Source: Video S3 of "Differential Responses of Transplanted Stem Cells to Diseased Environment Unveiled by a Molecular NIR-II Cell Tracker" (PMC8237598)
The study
The authors made CelTrac1000, a fluorescent cell label (the dye CH-4T carried by human serum albumin bearing a Tat peptide) that emits in the second near-infrared window (1,000-1,700 nm). They use it to follow transplanted stem cells in living mice, healthy or with disease models.

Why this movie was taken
It is part of the imaging in healthy mice. Mouse mesenchymal stem cells labelled with CelTrac1000 were injected into the tail vein of a C57BL/6 mouse, which was imaged from outside the body while lying on its side, with the right lung in view. Single greyscale panel: brightness is the near-infrared signal from the label (808 nm excitation). The matching figure lists a 1,100 nm long-pass filter and 200 ms exposure, with a lung image 1.5 h after injection; whether these apply to the whole movie is unsure. The dotted line is a drawn outline, presumably of the body. A faint title is printed at the bottom. No clock or scale bar is visible; playback speed is not stated.

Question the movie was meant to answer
Does the signal from the lung change in shape, size or position over time, and how?

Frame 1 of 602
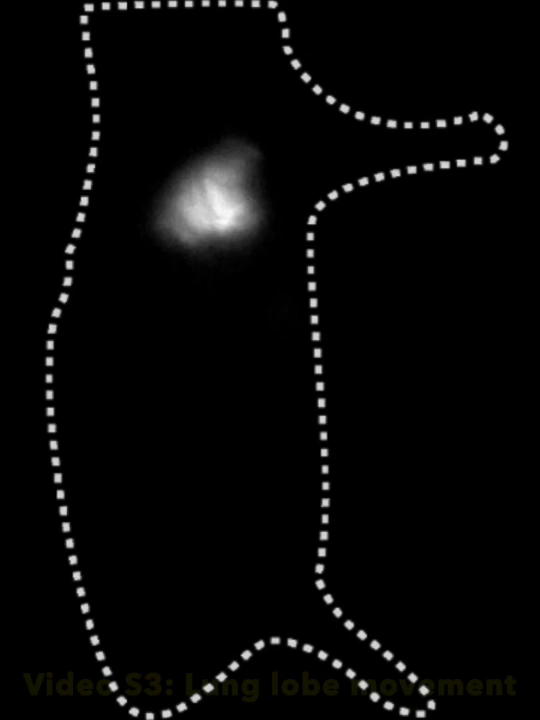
The right lung is holding a large share of the injected mesenchymal stem cells, so the CelTrac1000 they carry marks out lung tissue from within. Cells entering a tail vein pass through the right heart and reach the pulmonary capillaries first. In other studies, cultured mesenchymal stem cells, often 15-20 µm across, lodge in these vessels, which are only several micrometres wide. The signal here fits that: it is confined to the chest near the foreleg, narrowing toward the head and broadening toward the tail, while the abdomen, including the liver region, stays dark at this display setting.

The mouse right lung has four lobes, which slide against one another and the chest wall. When the diaphragm contracts and the ribs lift, the lobes expand and their bases are drawn tailward; elastic recoil returns them. Trapped cells should ride with this tissue, so the movie can test whether breathing, with smaller pushes from the heart, shifts or reshapes the signal.

Within the lung the label is uneven, with a brighter oblique band near the ventral, tailward side. Denser cell trapping, overlapping lobes or shading by ribs could each explain it, and scattering blurs single cells together. One frame cannot show the breathing phase.

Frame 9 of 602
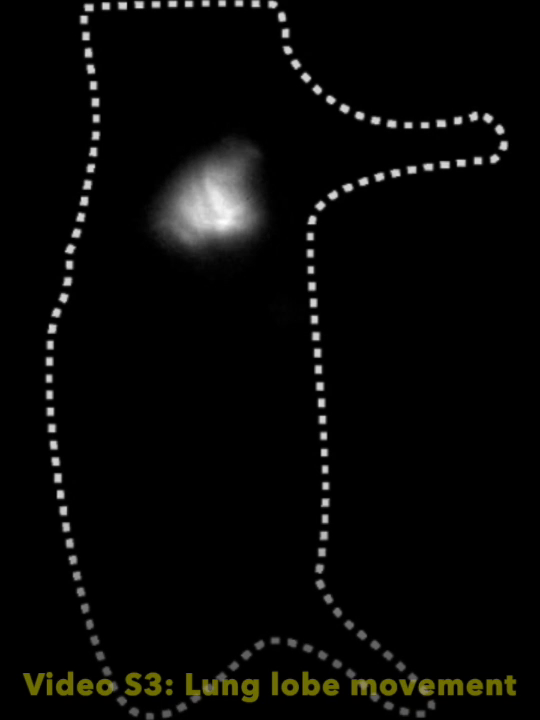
The right lung takes a quick breath, at rest in frame 5, inflated in frame 7 and almost back to rest by frame 9. At frame 7 the base reaches toward the abdomen and the dorsal edge spreads, so the area marked by the CelTrac1000-labelled cells grows by roughly a fifth, while the head-end tip barely moves. Contraction of the diaphragm, probably with some rib lift, would pull on the base in this way, and elastic recoil would then empty the lung.

The oblique bright band also deforms: at the peak its ventral, tailward end begins to separate as a patch beside a shallow notch in the tailward border, and by frame 9 the band is whole again but slightly softer, as if the last of the air were still leaving. The return of the same pattern within a few frames shows tissue carrying its trapped stem cells back and forth. Cells migrating or leaving the lung could not go and come back so fast.

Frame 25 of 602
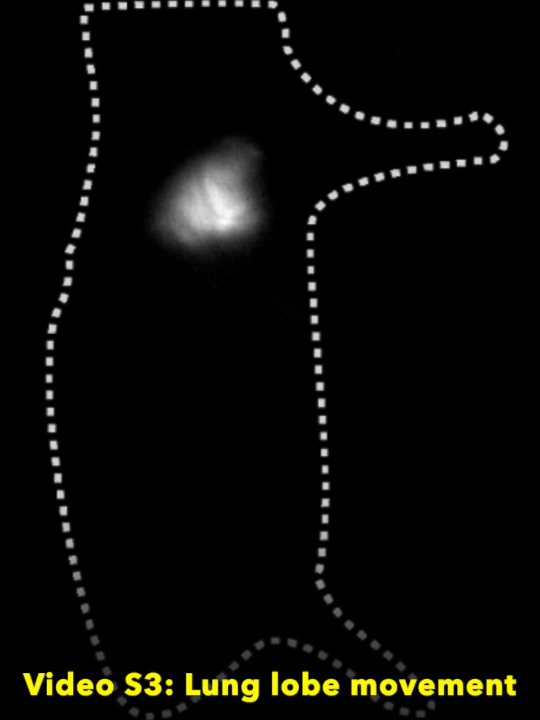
The right lung rests at its end-expiratory volume throughout frames 9 to 25, with no breath in this stretch. Its head-end tip and tailward border stay almost where they were, so the diaphragm has not drawn the lung base toward the abdomen. The marked area shrinks by only about 1%, and the oblique band and the darker streak beside it look slightly crisper, which fits a slow last phase of recoil after the breath at frame 7. In other anaesthetised mice, expiration likewise has a fast phase followed by a slow one (PMC8909479). No rhythmic nudge from the heart can be made out.

The steady streaks do not reveal their cause while the chest is still. Rib shadows, the edges of overlapping lobes and uneven trapping of the labelled stem cells would all look fixed. The breath at frame 7 deformed the band, however, which suggests that lobes or trapped cells moving with the lung contribute to it, since rib shadows should move less.

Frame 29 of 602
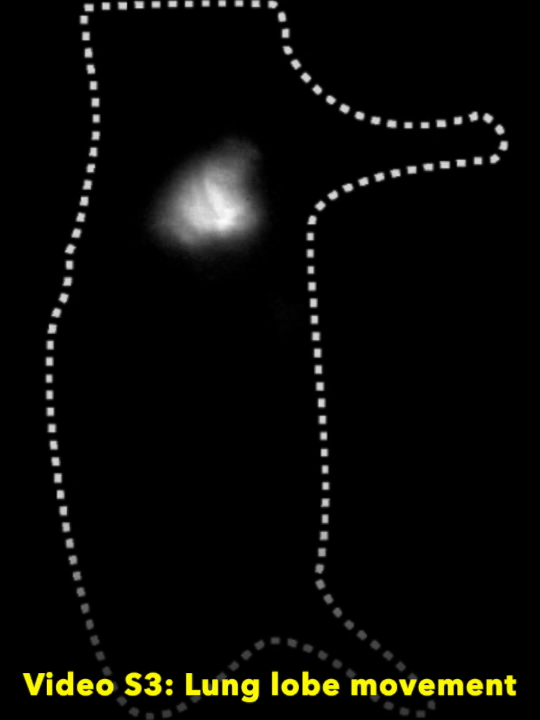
The right lung takes a second quick breath, about 20 frames after the one at frame 7, and deeper as caught. It is at rest in frame 25, inflated in frame 27 and back near its resting shape by frame 29. At the peak, tissue near the base moves toward the abdomen by about a tenth of the lung's resting length and the dorsal edge spreads, while the head-end tip shifts by only a small fraction of that. Contraction of the diaphragm, with some rib lift, probably pulled the base tailward, and elastic recoil then emptied the lung.

The lung also deforms unevenly. The oblique bright band splits into two patches and a notch opens in the tailward border, as if neighbouring lobes slid or spread apart; labelled tissue passing beneath rib shadows could add to the split. The total signal rises by about a quarter and falls back at once. Cells cannot arrive and leave so quickly, so the inflated lung probably brings more labelled tissue into view or nearer the body wall.

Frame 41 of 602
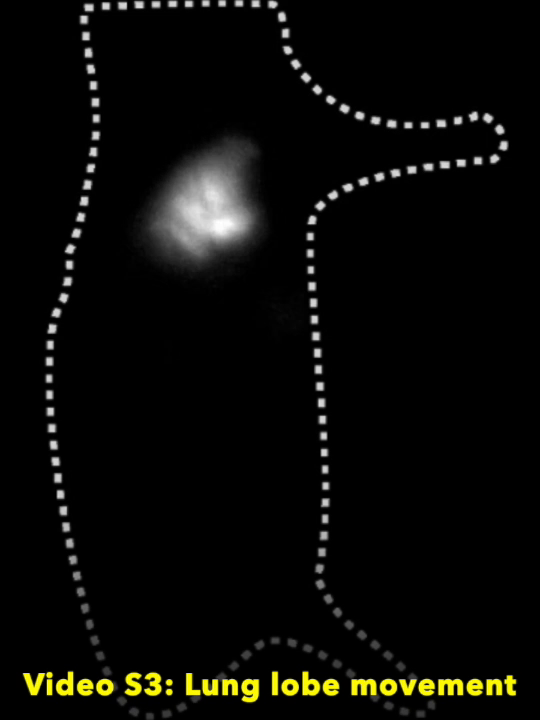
The right lung rests through frame 39, then inflates again by frame 41, repeating the earlier breaths. Its base extends toward the abdomen and its dorsal edge spreads outward while the head-end tip stays almost in place, as expected if the diaphragm pulls mainly on the base. The breaths so far, at frames 7, 27 and 41, are about 20 and then 14 frames apart, with long still phases between them. Brief inspirations and long end-expiratory pauses are common in anaesthetised mice, and the spacing here is uneven.

The oblique band again breaks into separate patches and the tailward border is notched beside the brightest one. This repetition points to the same mechanical deformation each time, probably lobes expanding and sliding unequally. The resting dark streak does not stay fixed, so stationary rib shadows alone cannot explain it, although ribs moving during inspiration could still contribute.

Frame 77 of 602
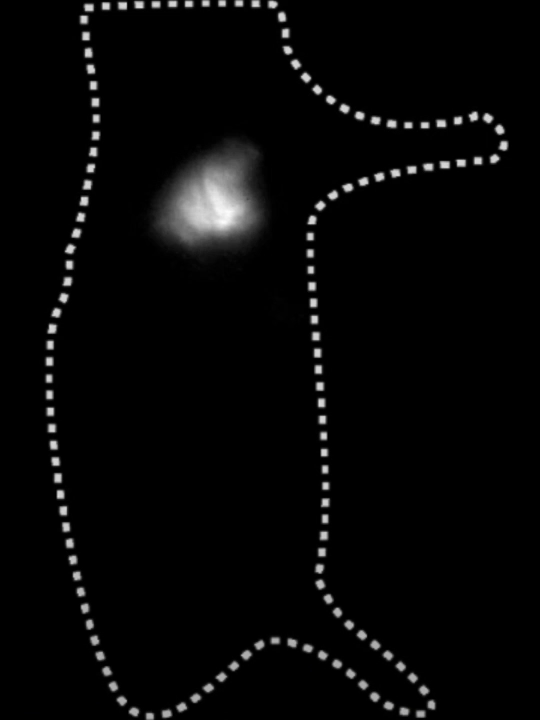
The right lung recoils from the breath at frame 41, rests, breathes once more at frame 63 and rests again through frame 77. Recoil from the first breath is complete by about frame 47, when the split patches have rejoined into one oblique band beside the dark streak. At frame 63 the base again moves toward the abdomen, the dorsal edge spreads and the ventral patch stands apart beside a notch; by frame 65 most of this has reversed. The softening of the band at this moment is therefore a breath, not a push from the heart.

This breath comes about 22 frames after the last, following intervals of 20 and 14, so respiratory drive repeats steadily without being strictly periodic. Between breaths no beat-like movement of the neighbouring lung can be made out. The return of the same internal pattern shows that inflation deforms the lung reversibly while the trapped stem cells apparently keep their places in the tissue, with no visible sign of clearance.

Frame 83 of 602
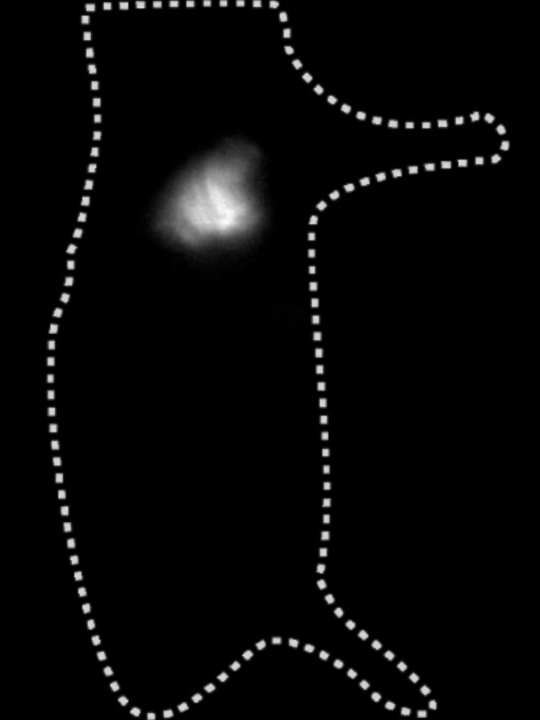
The right lung takes another breath and has recoiled by frame 83. From rest at frame 77, its base reaches toward the abdomen and its dorsal edge outward by frame 79, while the head-end tip hardly moves. One frame later most of the stretch is gone, leaving the band slightly soft. Elastic recoil probably does most of this emptying, since quiet expiration needs little muscle work.

The deformation is the same as before: the oblique band splits into patches and a notch opens beside the ventral one, then band and dark streak re-form. Such repeatability suggests that the same lobes expand and slide along the same paths, carrying their trapped stem cells.

This breath comes about 16 frames after the one at frame 63. The five breaths so far are 14 to 22 frames apart, so breathing is continuous but somewhat irregular.

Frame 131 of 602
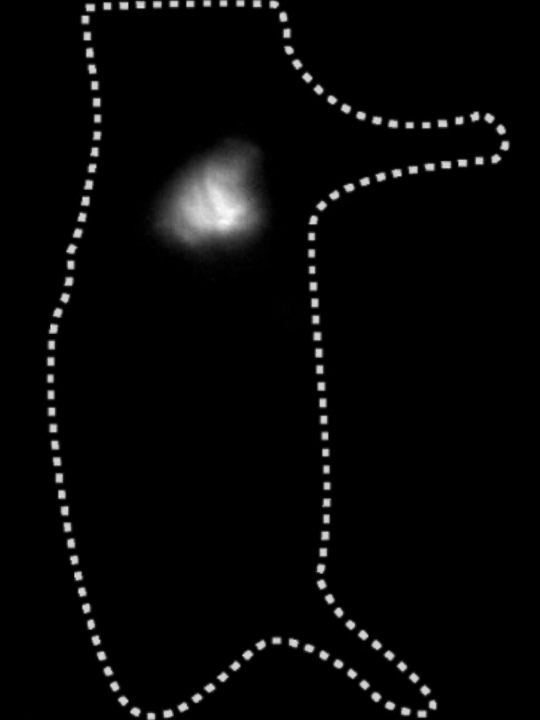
The right lung breathes twice between frames 83 and 131 and is back at end-expiratory rest by the end. The first breath is caught at frames 97 and 99, probably on either side of its peak: at 97 the ventral patch is bright and displaced tailward, and at 99 the base is already drawing back and the band is joining again. The second is caught near full stretch at frame 117, with the base toward the abdomen, the dorsal edge spread and the band split beside the notch, and is almost gone by 119. The smaller stretch seen in the first may reflect when it was caught rather than a shallower breath.

The intervals, about 19 frames from the breath at 79 and 19 again to the one at 117, lie within the range seen earlier. Between breaths the lung returns to the same volume, presumably because elastic recoil and the chest wall's outward pull balance there each time. The trapped stem cells keep the same overall pattern, with no visible redistribution or loss.

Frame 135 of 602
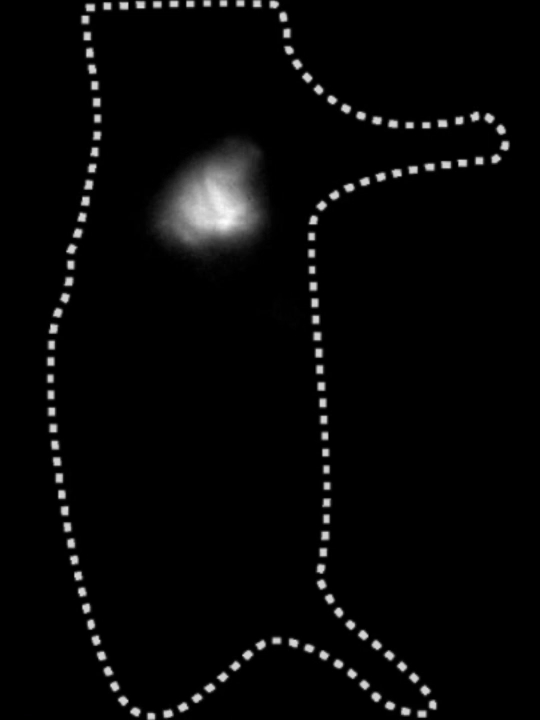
The right lung inflates within one frame, going from rest at frame 131 to a stretched state at 132, and by 135 it has recoiled almost fully. Its base moves toward the abdomen and its dorsal edge outward while the head-end tip stays nearly still, so the diaphragm probably provides most of the pull. The oblique band again breaks into two patches and a notch opens in the tailward border. The patches rejoin on recoil, carrying the trapped stem cells back with the tissue. The band remains slightly softer than before the breath, perhaps because the last of the air is still leaving.

This breath comes about 16 frames after the one at 117. The intervals so far run from 14 to 22 frames without a clear trend, so the brainstem generator appears to be driving the diaphragm steadily, with modest variation from breath to breath.

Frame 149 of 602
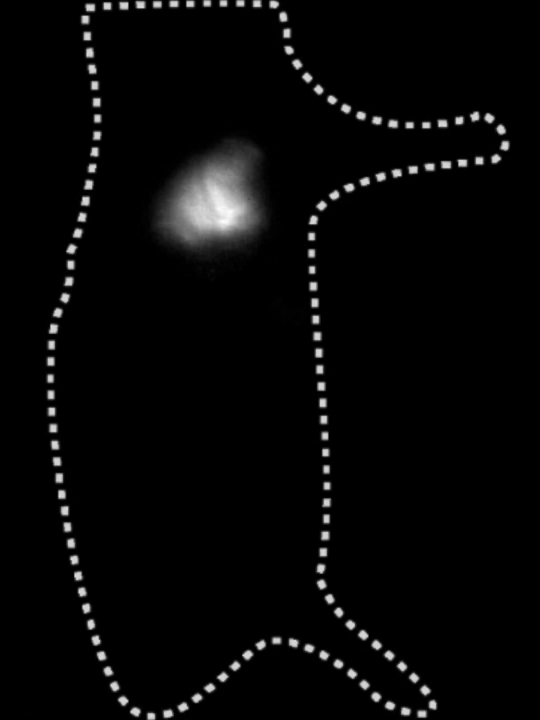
The right lung stays at its end-expiratory resting shape from frame 135 to 149. Its base remains drawn up toward the head, its dorsal edge does not spread, and the oblique band stays whole beside the dark streak. The marked area shrinks slightly and the band becomes a little crisper after frame 135, which fits a lung finishing its recoil after the breath at 132.

This is a genuine pause, since a breath of the kind seen earlier would have left at least its stretch or its recoil in these frames. It has lasted about 16 frames since the last inflation, within the 14 to 22 frames seen before, so another breath may be close. During it, lung recoil and the chest wall's outward pull presumably balance until the brainstem drives the diaphragm again.

The trapped stem cells keep the same overall pattern, again with no visible sign of leaving the lung.

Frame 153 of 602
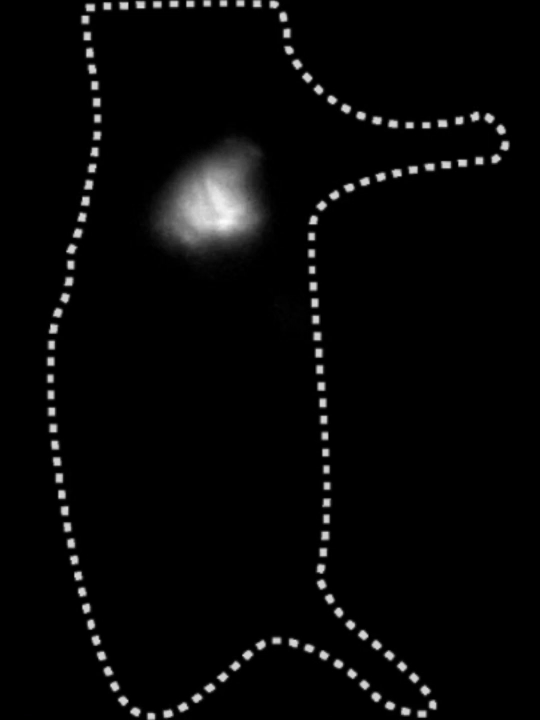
The right lung inflates once more and recoils within about two frames. From rest at frame 149, its base reaches toward the abdomen and its dorsal edge spreads by 151, while the head-end tip hardly moves. By 152 most of the stretch is gone, and by 153 the lung is close to its resting shape. The oblique band again splits into patches beside a notched tailward border, then rejoins, so the diaphragm's pull and the lung's elastic recoil appear to carry the trapped stem cells through the same reversible path.

This breath comes about 19 frames after the one at 132, with an unbroken pause between them. It fits the spacing of 14 to 22 frames seen so far. Such variation could reflect changing anaesthetic depth or respiratory drive, but these frames cannot distinguish them.

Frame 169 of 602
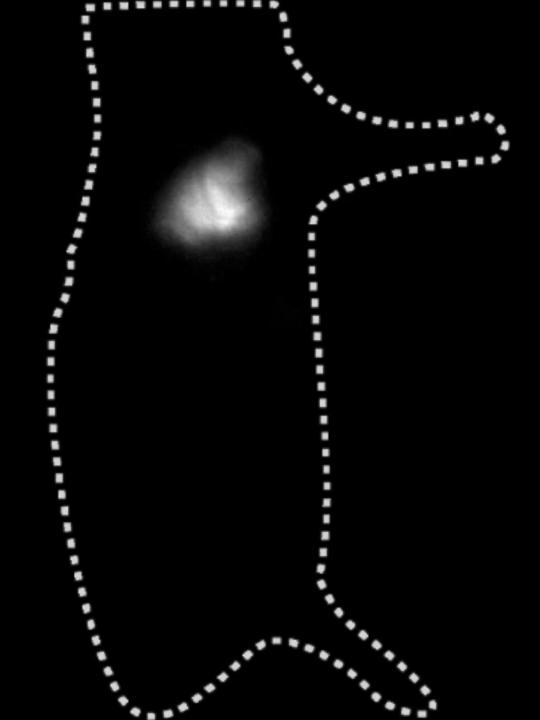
The right lung finishes settling after the breath at 151 and then rests at its end-expiratory volume through frame 169. Its base stays drawn up toward the head and its dorsal edge does not spread. At frame 153 the ventral patch still stood out slightly from the oblique band, and by 156 to 161 the two blend into one broader bright area. The marked area shrinks a little over the same frames, so this is probably the last of the recoil bringing the tissue back together.

About 18 frames have now passed since the last inflation, close to the usual spacing, and the stretch was followed closely enough that no breath is likely to have been missed. The next may be about to start. The dark streak and the trapped stem cells' overall pattern persist, with no visible clearance.

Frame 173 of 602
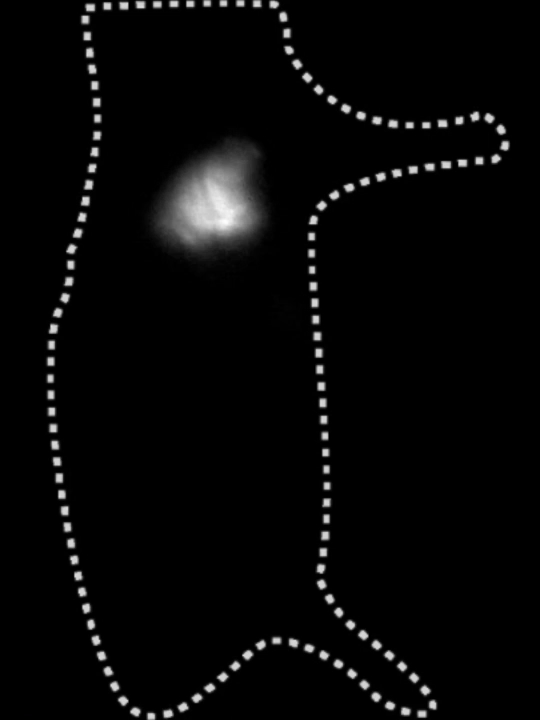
The right lung takes another quick breath, stretched at frame 171 and mostly recoiled by 172. The diaphragm probably pulls the base toward the abdomen while the dorsal edge spreads and the head-end tip barely moves. The oblique band again breaks into patches beside a notched tailward border, with the ventral patch brightest. By 173 the band and dark streak have re-formed, so elastic recoil has returned the trapped stem cells with their tissue.

This breath follows the one at 151 by about 20 frames, with no breath between. The previous two intervals were about 16 and 19, so breathing is fairly regular, and the later spacing is not clearly different from that of the first breaths.

A faint patch of signal in the ventral abdomen, just tailward of the chest, brightens at peak inflation and fades again with recoil. It is too weak to assign to labelled cells.

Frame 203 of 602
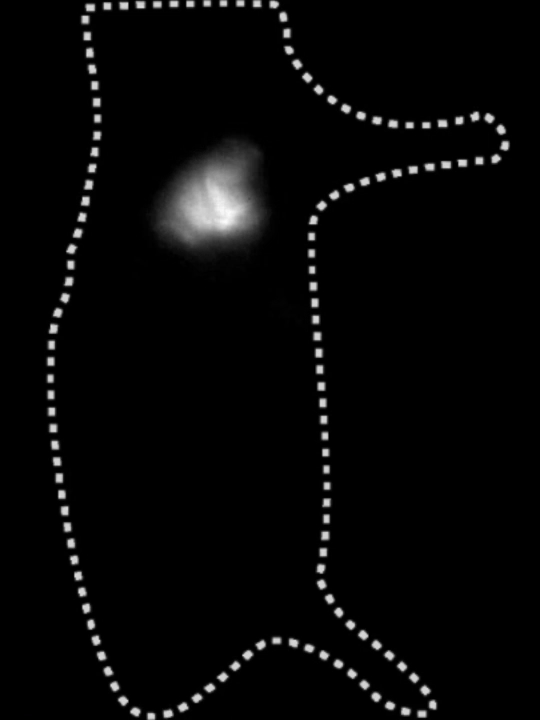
The right lung recoils from the breath at 171, rests, and takes one further breath at about frames 189 to 191 before settling again by 195. At 189 the base is moving toward the abdomen and the ventral patch is bright and displaced with it; at 191 the lung is softer and still slightly enlarged, with the band joining again. These frames probably fall on either side of the peak, so full stretch was not caught, and the softness near 188 was its beginning rather than its end. From 195 to 203 the base stays drawn up toward the head and the band stays whole beside the dark streak.

The breath comes about 19 frames after the one at 171, much as before. The trapped stem cells return to the same pattern, with no visible clearance.

The faint patch in the ventral abdomen is also barely detectable at rest and roughly doubles around this breath, so breathing modulates it but does not create it. Its source remains open.

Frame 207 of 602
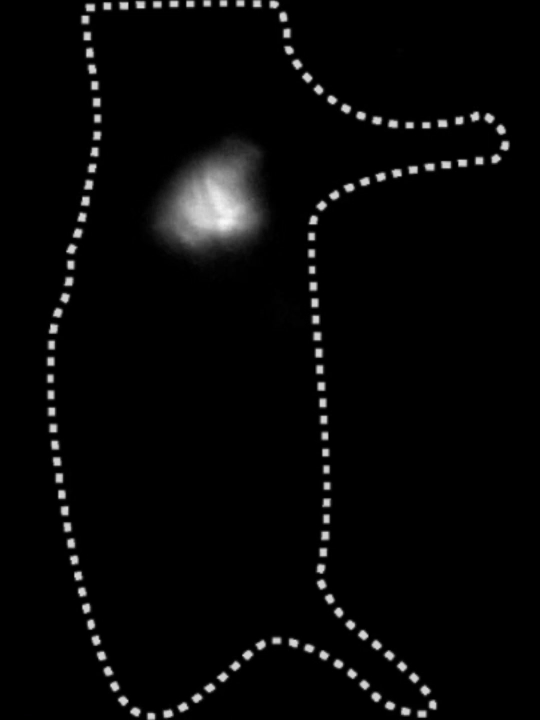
The right lung inflates within a single frame, from rest at 203 to a stretched state at 204, and has recoiled almost fully by 207. Its base moves toward the abdomen and its dorsal edge spreads while the head-end tip barely shifts, again pointing to the diaphragm as the main pull. The oblique band breaks into patches beside a notched tailward border, then re-forms with its dark streak, so the trapped stem cells return with their tissue.

This breath comes about 15 frames after the one near 190, toward the short end of the 14-to-22-frame range. Breathing is therefore continuous but only roughly regular.

The trace of ventral abdominal signal is clearly stronger at peak inflation than at rest, so breathing modulates it, though its source remains unknown.

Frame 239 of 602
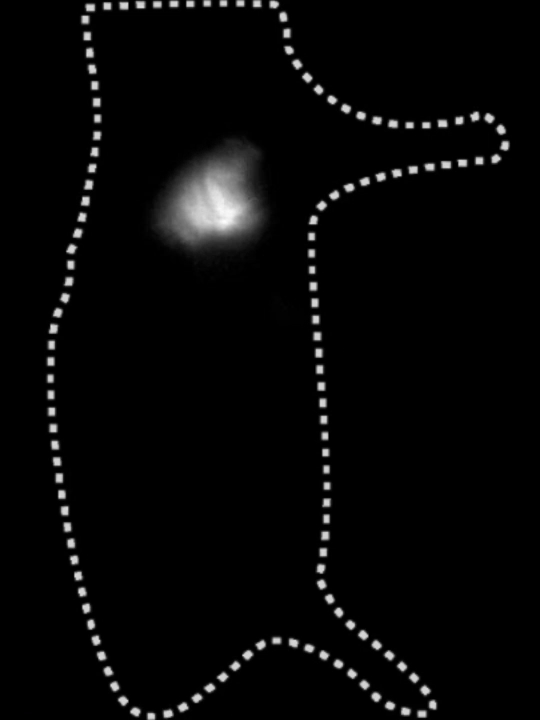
The right lung finishes its recoil, rests, takes one breath at about frame 225 and is at rest again by 227, staying so through 239. At 223 the ventral patch stands out a little as the lung begins to fill; at 225 the base is displaced toward the abdomen, the dorsal edge is slightly spread and the patch lies beside a shallow notch. The stretch seen is smaller than in most earlier breaths, perhaps because it was caught off its peak.

The breath comes about 20 frames after the one at 204 to 205, within the usual range, and an unbroken pause of at least 12 frames follows. The trapped stem cells return to the same overall pattern, with no visible redistribution or clearance, and the lung settles to the same mechanical balance as before.

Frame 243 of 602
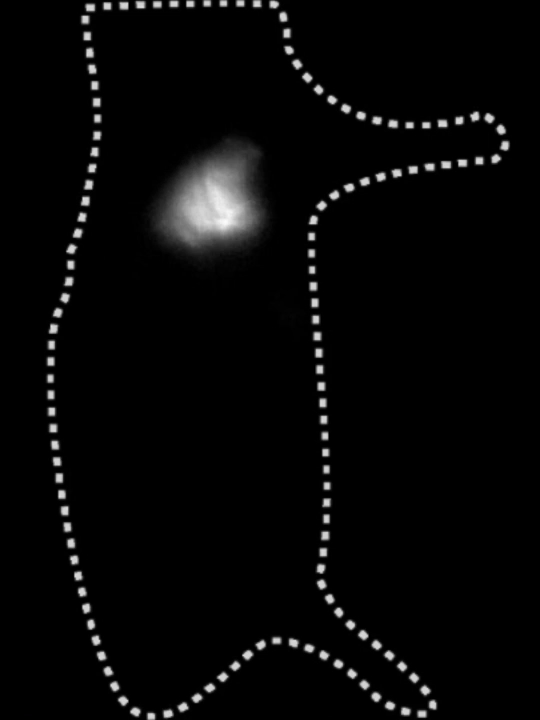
The right lung goes from rest at frame 239 to inflated one frame later, and by 243 it has recoiled almost fully. Its base reaches toward the abdomen and its dorsal edge spreads while the head-end tip barely shifts, again as expected if the diaphragm does most of the pulling. The oblique band breaks into patches, with the ventral one brightest beside a notched tailward border, then re-forms with its dark streak, still slightly soft. The trapped stem cells thus return with their tissue.

This breath comes about 16 frames after the one at 225. Over the last ten breaths the intervals have stayed between about 15 and 20 frames, so respiratory drive is probably fairly stable.

The faint ventral abdominal signal again rises at inflation, which supports breathing modulating it but does not identify its source.

